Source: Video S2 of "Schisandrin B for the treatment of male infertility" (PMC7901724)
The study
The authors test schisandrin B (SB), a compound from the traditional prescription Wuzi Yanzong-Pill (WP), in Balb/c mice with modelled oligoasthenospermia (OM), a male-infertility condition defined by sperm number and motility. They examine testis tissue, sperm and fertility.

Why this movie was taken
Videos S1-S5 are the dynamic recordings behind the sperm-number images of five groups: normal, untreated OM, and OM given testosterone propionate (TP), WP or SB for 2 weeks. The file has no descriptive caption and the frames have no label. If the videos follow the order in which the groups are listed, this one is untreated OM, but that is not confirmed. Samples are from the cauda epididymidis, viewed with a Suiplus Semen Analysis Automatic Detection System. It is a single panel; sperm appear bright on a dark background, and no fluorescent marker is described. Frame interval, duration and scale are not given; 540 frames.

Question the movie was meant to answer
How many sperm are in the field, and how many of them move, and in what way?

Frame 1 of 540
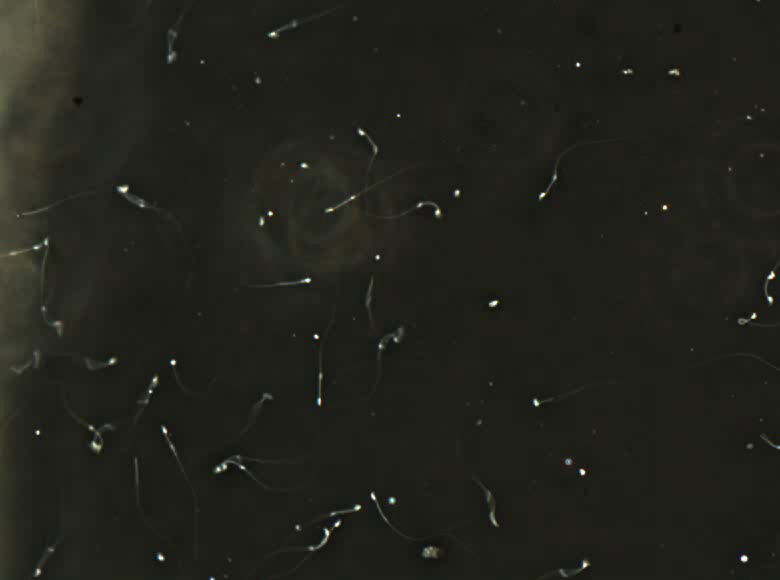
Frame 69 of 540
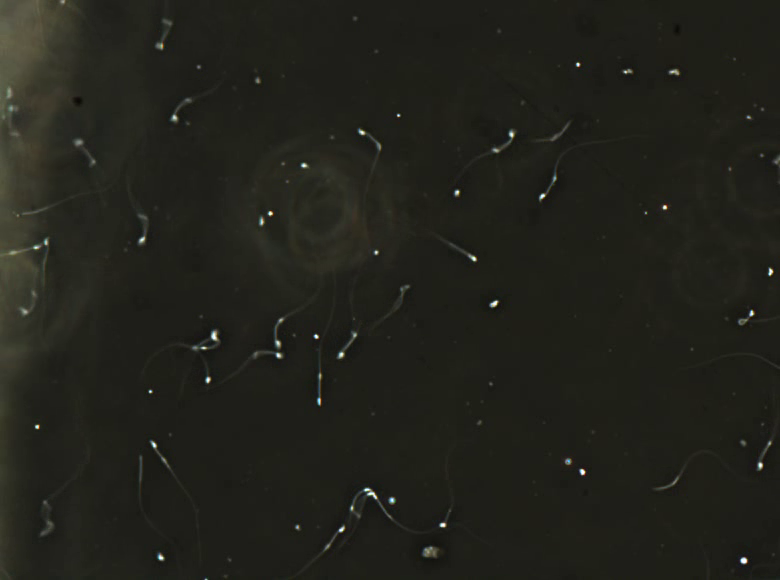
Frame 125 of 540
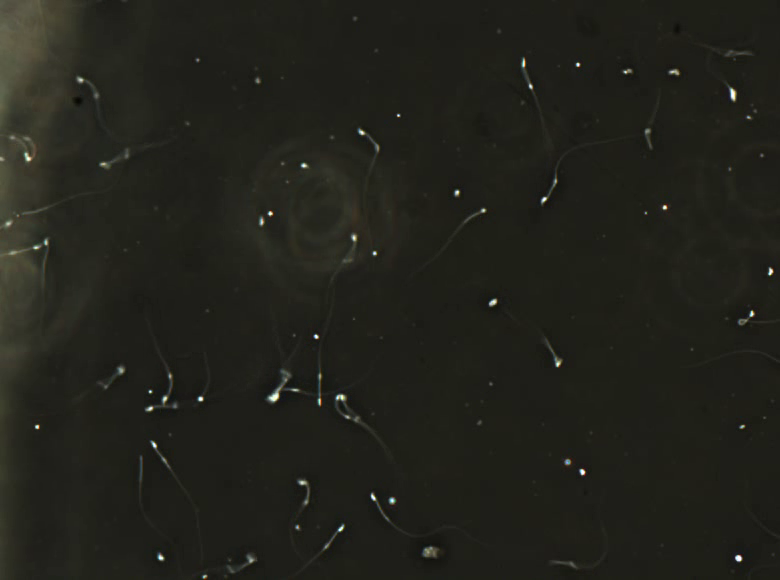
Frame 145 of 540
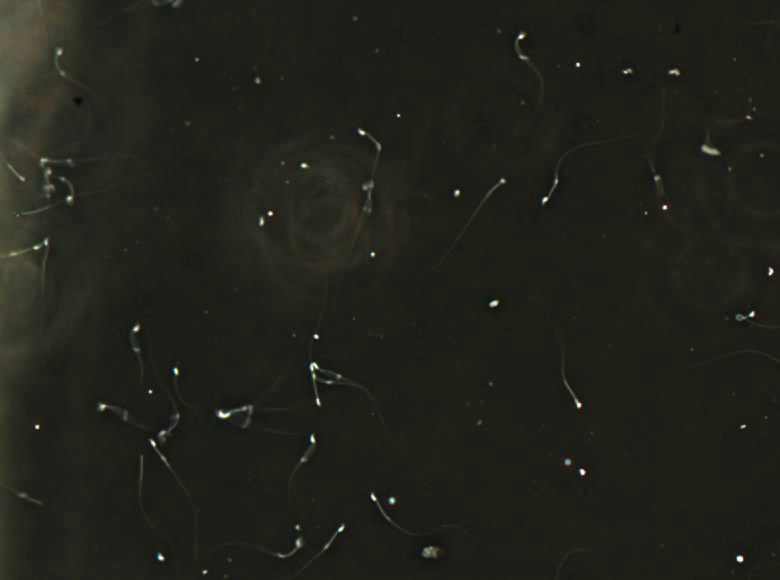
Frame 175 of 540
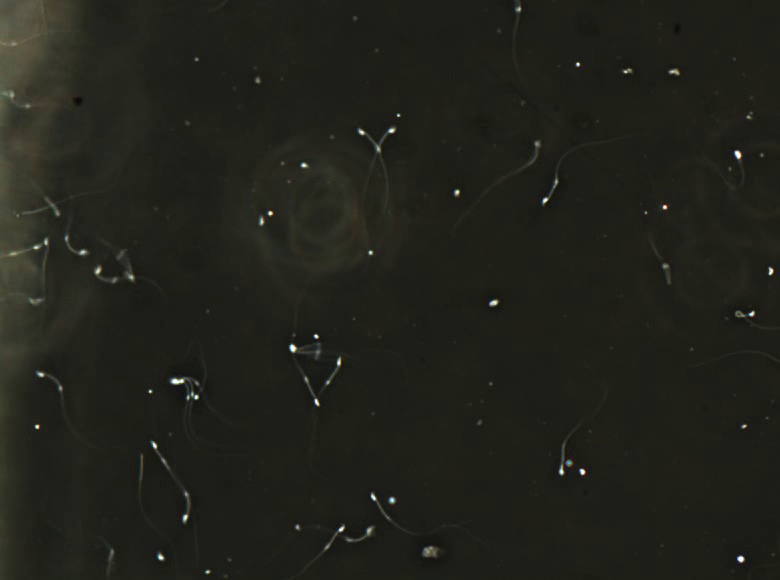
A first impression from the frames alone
A flagellum with no visible head or midpiece swims in circles for the whole movie. Seen: a thin tail led by a small round bead makes about ten clockwise loops of roughly 47 to 60 frames, without a hooked head or thick midpiece, and never stops. Known: the midpiece holds sperm mitochondria, while mouse sperm glycolytic enzymes are anchored along the principal piece. Inference: this may be a severed principal piece with a membrane bead or droplet, beating on glycolytic ATP alone. The earlier loops tend to be the shorter ones, so slow rundown is possible, but the spread is near the error of timing by eye. A head or midpiece too faint to resolve is the main alternative.

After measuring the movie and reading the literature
Sperm tail without head or midpiece keeps swimming
In one film of mouse sperm, one thin tail led only by a small bead, with no visible hooked head or mitochondria-bearing midpiece, swam about ten clockwise loops and never stopped.

The tests that would settle identity, stains for DNA and mitochondria and metabolic blocks, cannot be run on this film. What follows rests on one cell.

A mouse sperm has a head, a midpiece wrapped in mitochondria and a long thin principal piece. The first reader saw a tail that seemed to have only the last. The pixels agree. A bead-led tail was followed for 538 frames and turned clockwise 10.2 times, in loops of 47 to 58 frames. Behind the bead the tail is dim and fades smoothly, from 18 grey levels at 5 px to 10 at 20 px. Eight of eight headed sperm measured in the same field read 28 or more over px 8 to 20, then fall to the level this tail shows from the start. A still, headless tail beside it keeps a bright midpiece, so losing the head does not hide one. Of 23 moving tracks, six are pieces of this cell and the other 17 score far brighter.

Some measurements speak for caution. One headed cell also read dim in a single frame. The bead has a head's area, though it is rounder. A faint stub ahead of it suggests that the bead sits on the filament as a droplet would, but I ran no sideways control for the stub.

My reading is a principal piece broken near the annulus, about 60% likely. A small abnormal head on a mitochondria-poor tail, or a midpiece balled up in the bead, remain possible. The energy claim goes beyond the film: glycolytic GAPDS is anchored in the principal piece, but neither absent mitochondria nor fuel use was tested. Later loops are about 12% longer, beginning before contact with a sperm bundle, yet step size does not fall; energy rundown is not shown.

Repetition is not established. Video S5 has at least two candidate bead-led tails without a second bead, but one S5 control is as dim just behind its head, and one candidate's tail meets another sperm. S4 gave none of 34 moving tracks; S1 gave loose dots, with one weaker candidate unviewed; S3 was not screened. Nothing can be said about treatment groups.

The source paper neither mentions nor plots such cells in what I read: its text in part, Figure 2, and the supplement. The nearest opened paper describes motile headless Odf2 mutant tails that break above the midpiece; annulus mutants bend at the junction proposed here. What remains as new is one untreated-in-vitro, spontaneously occurring, looping tail with no visible midpiece. It deserves a stain.

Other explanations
1. Sperm with a thin or mitochondria-poor midpiece and a small or abnormal head (the bead): about 20%. For: bead area 23 px against heads 24-26; infertility study; a headed cell can look dim in one frame. Against: rounder bead, stub ahead, no step in a 538-frame median.
2. Head-neck decapitated tail with a droplet at its front: about 8%. Against: the static headless tail keeps a bright midpiece.
3. Head and midpiece folded or coiled inside the bead: about 8%. For: would hide mitochondria in a saturated blob. Against: bead about 6 px, midpieces about 16-28 px.
4. Debris stuck to a tail with the midpiece out of focus or blurred: about 4%. Against: held over 538 frames while other midpieces are sharp.
5. Carriage by flow or a passing cell: very unlikely; the nearby bead at (150,391) stays nearly still through most of the loops (it shifts slightly later).

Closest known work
Nearest opened: PMC6776547 (passages). Odf2+/- mice give motile neckless tails without significant forward motility. Same: mouse tail moves without head. Differs: break is at the neck-midpiece connection, above the midpiece; genetic cause. What is left as new: one spontaneously occurring tail with no visible midpiece, looping for a whole film.
Also opened in passages: PMC11648301, annulus review: weak midpiece/principal-piece junction bends into hairpins; no swimming severed principal piece in passages read. PMC7827751: Cabs1 loss removes the annulus and bends the tail there. PMC10499166: GAPDS bound to the principal-piece fibrous sheath; plausibility only. PMC7136151: Kif9 mutant sperm circle through asymmetric beating; intact cells.
Search openings only: PMC9445201 (respiration in midpiece, glycolysis in principal piece), PMC2763286, PMC11736427 (head-tail separation).
From memory, not opened, leads only: microdissected mammalian flagella; mouse sperm motile with respiration blocked.

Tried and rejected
First tracker left the cell at about 320: replaced. Beat frequency: no stable peak (7.6-25 frames between windows). Tail length: trace fades past about 50-60 px. Candidate (536,402): headed sperm. S1 low scorers: free dots; S5 candidate at (558,211): no steady bead-led tail. Energy rundown: not shown. My earlier statement that the lengthening follows bundle contact was wrong: it starts before. My earlier reference range 28-52 holds for px 8-12; over px 8-20 it is 28-85. Frame interval and micron scale not given, so no physical speeds.

